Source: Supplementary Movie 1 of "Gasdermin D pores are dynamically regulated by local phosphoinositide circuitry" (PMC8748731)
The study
Gasdermin D is a protein that, once its autoinhibitory C-terminal domain is cut off, inserts into the plasma membrane and forms large pores, driving the inflammatory cell death program pyroptosis. The authors built PhoDer, a human gasdermin D whose C-terminal domain is cleaved off by light, to switch the protein on directly in living cells and study how its pores behave.

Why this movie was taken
It tests PhoDer in a macrophage line. RAW264.7 mouse macrophages, transiently transfected, express PhoDer and the membrane-targeted red calcium sensor jRCaMP1b (brighter when calcium rises). PhoDer is activated continuously during filming. Single panel, epifluorescence, 241 frames. The signal is shown in false colour, apparently from black through blue and purple to orange and yellow as it gets brighter; no colour key is given. No clock or scale bar is visible in the frames seen. The methods give a general imaging interval of 12 to 15 s, but not the exact one for this movie.

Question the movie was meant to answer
Does the calcium signal in these cells change while PhoDer is being activated, and if so where and how over time?

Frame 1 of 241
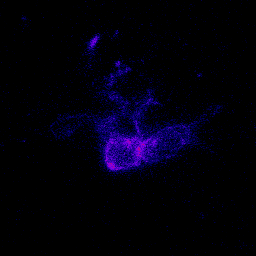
This macrophage keeps its cytosolic calcium near 100 nM, roughly ten-thousandfold below the medium, because plasma-membrane and ER pumps keep expelling what leaks in. Gasdermin D threatens that gradient: its freed N-terminal domains bind acidic lipids of the inner leaflet and assemble into pores about 20 nm wide, which pass calcium and other ions. In natural pyroptosis, inflammatory caspases make the cut; here light cleaves PhoDer, so pore formation can be tested without upstream inflammatory signalling. Membrane-tethered jRCaMP1b reports calcium just beneath the membrane, where entry through pores should register first.

At the start the cell appears to be at rest, with low jRCaMP1b signal throughout. The compact cell body has a brighter rim around a dimmer interior, as expected for a membrane sensor seen edge-on, and thin, branched processes still extend from it, so it has not rounded up or ballooned. A fainter, flatter region adjoins the body, either its own spread lamella or a second cell expressing less sensor. The few brighter patches, at one corner and along the junction with that region, probably reflect folded or overlapping membrane rather than local calcium; a single frame cannot separate sensor amount from calcium. Later changes against this baseline will be the informative part.

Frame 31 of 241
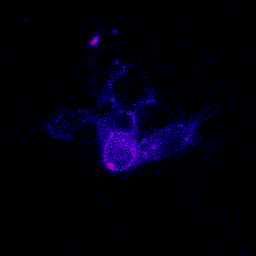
Light has been available to cleave PhoDer throughout this interval, yet the macrophage still holds its calcium near baseline: jRCaMP1b shows no sustained rise across the cell body or its flatter neighbouring region. Either too few N-terminal fragments have assembled into open pores, or the pumps and membrane repair are keeping up with a small leak; the sensor cannot tell these apart.

What does change, gradually, is shape. The angular cell body becomes a smoother oval, while the processes stay extended and the one rising from the body broadens and bends. This could be ordinary cytoskeletal remodelling or very early swelling, but there is no ballooning. The bright patches along the junction fade as the outline rounds, whereas the corner patch persists, which fits folded membrane better than a calcium pulse. A small isolated spot beyond the processes becomes brighter and more compact, perhaps a contracting process tip; local calcium entry there remains possible but unproven.

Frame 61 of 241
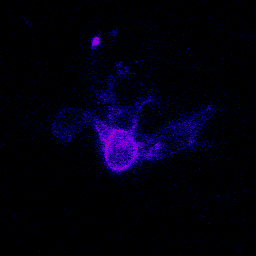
The macrophage may be starting to lose its tight hold on calcium, but only slightly and locally. jRCaMP1b stays near baseline until about frame 55. The rim on the side away from the flat region brightens first, and by frames 60–61 the body is up by about a fifth and the shoulder, where the side process joins it, by nearly half. The nearest part of the branched process brightens slightly with them, but the flat neighbouring region does not, so stronger illumination is an unlikely cause. A few open gasdermin pores whose leak slightly outpaces the pumps would fit, as would calcium release from the ER. Membrane gathering at the shoulder as it thickens could also raise the signal without any calcium change.

The cell keeps its processes and its body does not balloon, so any leak is still tolerated. The corner patch fades around frames 41 to 46, so its earlier persistence was weak evidence for folded membrane: a fold may have smoothed out, or a prolonged local calcium signal ended. The isolated distant spot stays bright throughout, unlike a brief calcium pulse.

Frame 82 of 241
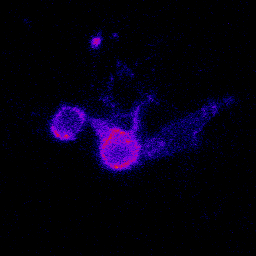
Calcium control now falters in several places, and it does so in fits rather than by steady collapse. The shoulder signal noted at frame 61 is back to baseline by about frames 65–71, so that rise was transient, which argues against simple membrane gathering. The rounded lobe beyond the side process starts to climb at about frame 69, while the shoulder is still quiet; the shoulder and body step up at 73–74. The lobe dims around frame 79, then jumps by about half at 81–82, when its rim and the body are at their brightest so far. In those same frames the flat region's far tip roughly doubles its signal while the rest of that region stays dim, so the rise is not field-wide.

Intermittent gasdermin pore opening, or repair repeatedly removing leaky patches, could explain these swings; pulsed ER release remains possible. The lobe and the far tip lie at opposite ends of the group, so their near-simultaneous rise is not simple spillover between neighbours; it may be a shared signal or coincidence. The lobe, either a bulging part of this cell or a neighbour, rounds up as its connection narrows, so edge-on membrane probably adds to its rim signal. The body widens slightly, perhaps early swelling, but keeps its processes.

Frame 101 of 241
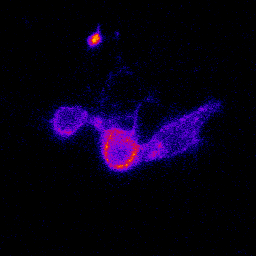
Calcium now surges and recovers on different schedules in different parts of this group. In the main body, jRCaMP1b steps up at frame 90 and peaks twice, near frames 94 and 99, most strongly on the side facing the flat region, with a partial dip between. It then loses about a quarter of its signal in two frames, by 101, while staying above its frame 82 level. So fast a fall suggests that entry briefly outran the pumps before pores closed or were removed. In other pyroptotic cells, calcium influx through gasdermin pores triggers ESCRT-dependent membrane repair (PMC12501301). ER release still cannot be excluded.

The distant spot brightens nearly fourfold within one frame at 92, holds until 99 and is fading by 101, so it can pulse, and its earlier steady brightness should not be read as calcium-insensitive. The flat region's far tip loses its flare by about frame 88. The region itself begins to brighten at 94–95, alongside the body's first peak, then jumps at 101 as the body falls. The lobe dims until about 94 and recovers to its frame 82 level by 101. These mixed timings argue against an illumination change and fit separate cells or weakly coupled compartments. The upright process thins but remains, and the body does not balloon.

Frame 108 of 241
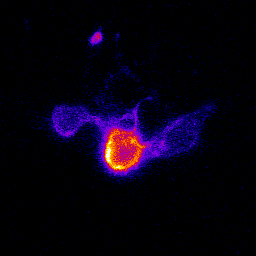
The main cell's calcium now goes from a local leak to a cell-wide surge. After the previous peak, jRCaMP1b keeps falling through frame 103 on the side facing the flat region, but a patch on the opposite rim stays bright and intensifies through frame 106. It spreads along that side by 107, and by 108 the whole body brightens abruptly, still strongest where it began. The signal over the centre probably comes from membrane above and below.

A cluster of gasdermin pores at that patch could feed a steep local gradient that buffers and pumps initially contain. The abrupt spread suggests a threshold: more pores opening, pumps being overwhelmed, or calcium-triggered ER release amplifying the entry. These frames cannot separate them.

The upright process brightens with the body, so it probably shares its cytosol. Meanwhile the flat region and distant spot fade and the lobe stays dim, strengthening the case for separate cells or poorly coupled compartments. The body still shows no ballooning.

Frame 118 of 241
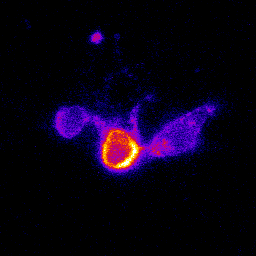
The main cell stays loaded with calcium, but the site of strongest entry appears to change. The patch that led the frame 108 surge weakens through frames 110–115, while jRCaMP1b strengthens at the corner facing the flat region, then brightens sharply along that side by 118. Losing one hotspot while gaining another suggests that pores close or are removed at one site as others open elsewhere. Regenerative ER release could also shift the peak, but fixed membrane folds or uneven sensor would not easily do so.

The flat region dims until about frame 113, apart from a brief bump at 110–111. Its far tip brightens first, at 114–115, then the whole region nearly doubles between 116 and 118, most strongly near the junction. This time it rises together with the body's facing side, whereas its jump at 101 came as that side was falling. The two therefore show no fixed order; a shared signal such as released ATP, weak coupling or coincidence all remain possible. The tip's early rise argues against simple calcium spillover. The body still does not balloon.

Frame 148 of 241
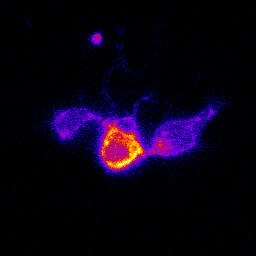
The main cell stays calcium-loaded, but its dominant entry site waxes and wanes instead of running away. jRCaMP1b intensifies along the side facing the flat region through about frame 127, then loses some 40% there by 134 while the base stays bright. The facing side then partly recovers, and the opposite rim brightens with it, so by 148 the signal runs more evenly around a thickened, patchy rim. Permanently open pores should let calcium settle at a uniform high level, so this pattern favours pores closing or being cleared while others open. ER release could contribute, and membrane ruffling may thicken the rim.

The oval body becomes angular again, drawn out toward the shoulder and junction, which weakens my earlier suggestion of early swelling and probably reflects working actomyosin and adhesions. The upright process beads around frames 127–132, then dims abruptly and remains as a thin strand, while the lobe loses its roundness.

The distant spot fires at frames 119, 123, 129–130 and 133, the last pulse decaying over some 15 frames, so it pulses on its own schedule. The flat region dims and recovers with the body's facing side to within about a frame, which suggests coupling or a shared drive but does not show which.

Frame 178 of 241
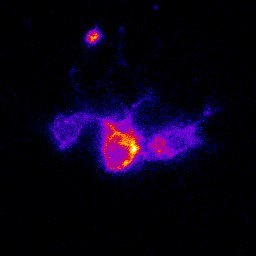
The main macrophage briefly regains some control of its calcium, then loses it again at one corner. jRCaMP1b fades gradually around the side away from the flat region. The bright arc along the base holds until about frame 163, then breaks up, and by 172 the body has lost about 30% of its frame 148 signal. The facing corner then re-brightens by about half within some five frames, leaving a compact hotspot at 178 while the opposite side stays low. Pumps and closure or removal of pores probably outpaced entry until about 172, before a renewed local leak or ER release. Bleaching could add to the slow decline, but not to the rebound. The shoulder acts separately: it switches up at 153–154, holds about five frames and drops at 159.

Part of the bright arc now runs inside the outline, bordering a dim oval that is probably the nucleus, so internal or folded membranes may contribute.

The distant spot flares at 151, blips at 167 and flares again at 178, so calcium there still recovers between pulses. The flat region's tail thins to a nearly detached tip, while its near side brightens from about 174. The cells are still remodelling, and the main body has not ballooned.

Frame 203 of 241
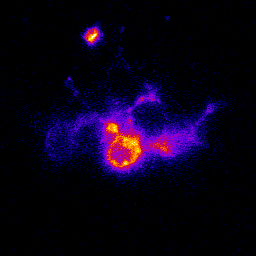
The main macrophage spreads its calcium signal more evenly while drawing in its edge on the side away from the flat region. The facing-corner hotspot dominates through about frame 191, but weakens, and the body reaches a low near 193. jRCaMP1b then recovers to about its level around frame 178, this time nearly encircling the dim, probably nuclear, oval by 203. Partial control is thus neither kept nor wholly lost. The shoulder switches up at 180–182 and 187–189, falling back between, then gathers into a steady bright knob from about 194. Renewed entry could drive calcium-dependent actomyosin contraction; gathered or internal membrane must also add signal, so not all of this brightening is calcium.

The lobe does the opposite, becoming rounder and somewhat larger from about 183, then losing its thin rim almost to background by 203. That resembles local ballooning, though membrane lifting out of focus could look the same, and its dimness need not mean low calcium.

The upright process flashes at 191, drops by 194 and switches on again at 199, so fast reversals continue. The distant spot returns to its resting level by 188–189, jumps at 190 and dips only briefly at 201–202, so its high periods are lengthening. The flat region draws toward the junction, and its tip remains connected by a strand, so it had not detached.

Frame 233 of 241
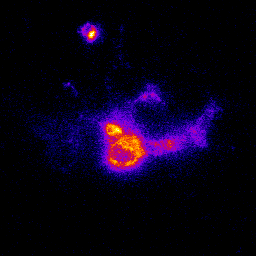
The main macrophage settles into a sustained high-calcium state, with smaller swings than before. jRCaMP1b stays high around the probable nucleus and spreads more evenly across the side facing the flat region, while the shoulder knob stays bright and broadens. Entry and extrusion may be nearly balanced at this higher level, though gathered or internal membrane probably supplies part of the signal. The body still does not balloon or lose its signal, so I see no sign of lysis.

The lobe loses its ring by about frame 209, leaving a diffuse haze. Its summed signal is some 40% lower at 210 than at 190, and fine strands nearby stay sharp, so a blur of the whole field does not explain it. Rupture, falling calcium or membrane moving away all could, so my ballooning suggestion remains unproven. The flat region narrows but puts out a small foot at its far end from about 213, which broadens by 223, suggesting its cytoskeleton still works. The upright process keeps its head as its stem fades.

The distant spot no longer recovers between pulses. It has rounded into a ring-like body about twice its early area, with signal contracting to one focus beside a dimmer portion, possibly a swollen fragment or a bleb; calcium there is no longer uniform.

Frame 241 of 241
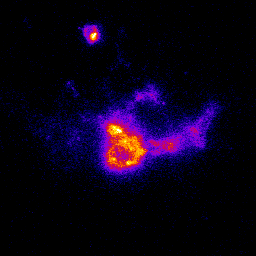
The main macrophage ends the movie still holding its high-calcium state, at roughly 3.5 times its starting signal. jRCaMP1b rises by about a tenth across the body from around frame 228, most where the shoulder knob meets it, and by about frame 237 the dim gap between them has filled in, while the probable nucleus stays dim. The cell may be drawing the knob back in, so gathered membrane could explain part of this as well as further entry. The flat region, the upright process's head and the distant spot's bright focus change only slightly.

The body never balloons or loses its signal for good, so I see no lysis by the end. Across the movie, calcium rose late, first locally, then fell and rose again at different sites and times. Light-activated gasdermin pores that open and then close or are removed would explain those reversals better than permanently open pores. jRCaMP1b does not photoswitch under blue light (PMC4846379), so a direct effect of activating light on the sensor is unlikely. The sensor does not show the pores themselves, however, and without a PhoDer-free or calcium-free control in this movie, ER release and light damage remain possible.

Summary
Macrophages keep cytosolic calcium low by pumping it out. PhoDer's light-freed N-terminal domains should assemble into pores that let it in, while pumps and membrane repair oppose the leak. At the general 12–15 s interval, the movie would span roughly 50–60 minutes, but its exact interval is unknown.

The main cell stayed near baseline until about frame 55, showed a small transient at 60–63, then rose in steps from 73. It peaked near frames 94 and 99 and halved by 104. A patch on the side away from the flat region then led a cell-wide surge at 108, and by 118 the strongest signal had moved to the facing side. The signal dipped at 134 and again at 172, re-brightened at the facing corner by 176, spread more evenly around the cell by 203 and stayed about 3.5 times baseline to 241.

The body reshaped without ballooning or losing its signal for good, so I saw no lysis there. Continued remodelling also contrasts with other macrophages, in which gasdermin permeability coincides with the end of movement (PMC5682879). The adjoining lobe's fate is unclear. Reversible pore activity balanced by extrusion fits best, but the sensor does not show pores.

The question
Yes, the signal changes during PhoDer activation. It rises late, starts locally and fluctuates. Frames 1 and 31 show the baseline, 94–108 two peaks, a fall and a surge, 118 the relocated hotspot, 172 partial recovery and 203–241 the sustained high state. The lobe, flat region and distant spot brighten and dim on partly different schedules, which argues against a common illumination change; at times, as at 81–82 and 116–118, two parts rise together. Brief local flares also appear in the paper's HeLa-cell movie, so they are not peculiar to this macrophage.

The movie answers where and when the signal changes clearly, but the cause only partly. Gathered membrane contributes to some brightening, especially late. jRCaMP1b itself does not photoswitch under blue light (PMC4846379), but one field without light-only, PhoDer-free or calcium-free controls cannot separate gasdermin pores from ER release or light damage.

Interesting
First, the strongest calcium signal moves across the main cell between frames 108 and 118. Pores may cluster and be cleared locally, or ER release may shift. I am confident of the move, but not its cause. Imaging labelled gasdermin and ESCRT-III alongside calcium, with calcium-free medium or ER depletion, would test this.

Second, the distant spot switches on, usually within a frame or two, at 92, 119, 123, 129–130, 133, 151, 167 (weakly), 178 and 190, dimming in between, often independently of the main body. From 190 it stays high apart from a dip at 201–202, and it swells to about twice its early area. Most strong pulses reach a similar height, so a few pores opening and closing in a small volume, or a saturating sensor, could explain them. It may be a separate cell fragment or a weakly coupled process tip. The pulses are clear; its identity is not. A cytosolic dye with photobleaching would test continuity, and a calcium-insensitive membrane marker would exclude shape effects.

Third, the lobe brightens from about 69 to 82, enlarges from about 183, and loses its ring by about 209 with some 40% of its summed signal, while the main cell persists. Blur of the whole field is unlikely because fine strands nearby stay sharp. It could have ruptured, lost calcium or moved its membrane away; my confidence in rupture is low. Z-stacks with a membrane marker and an impermeant dye would distinguish these.

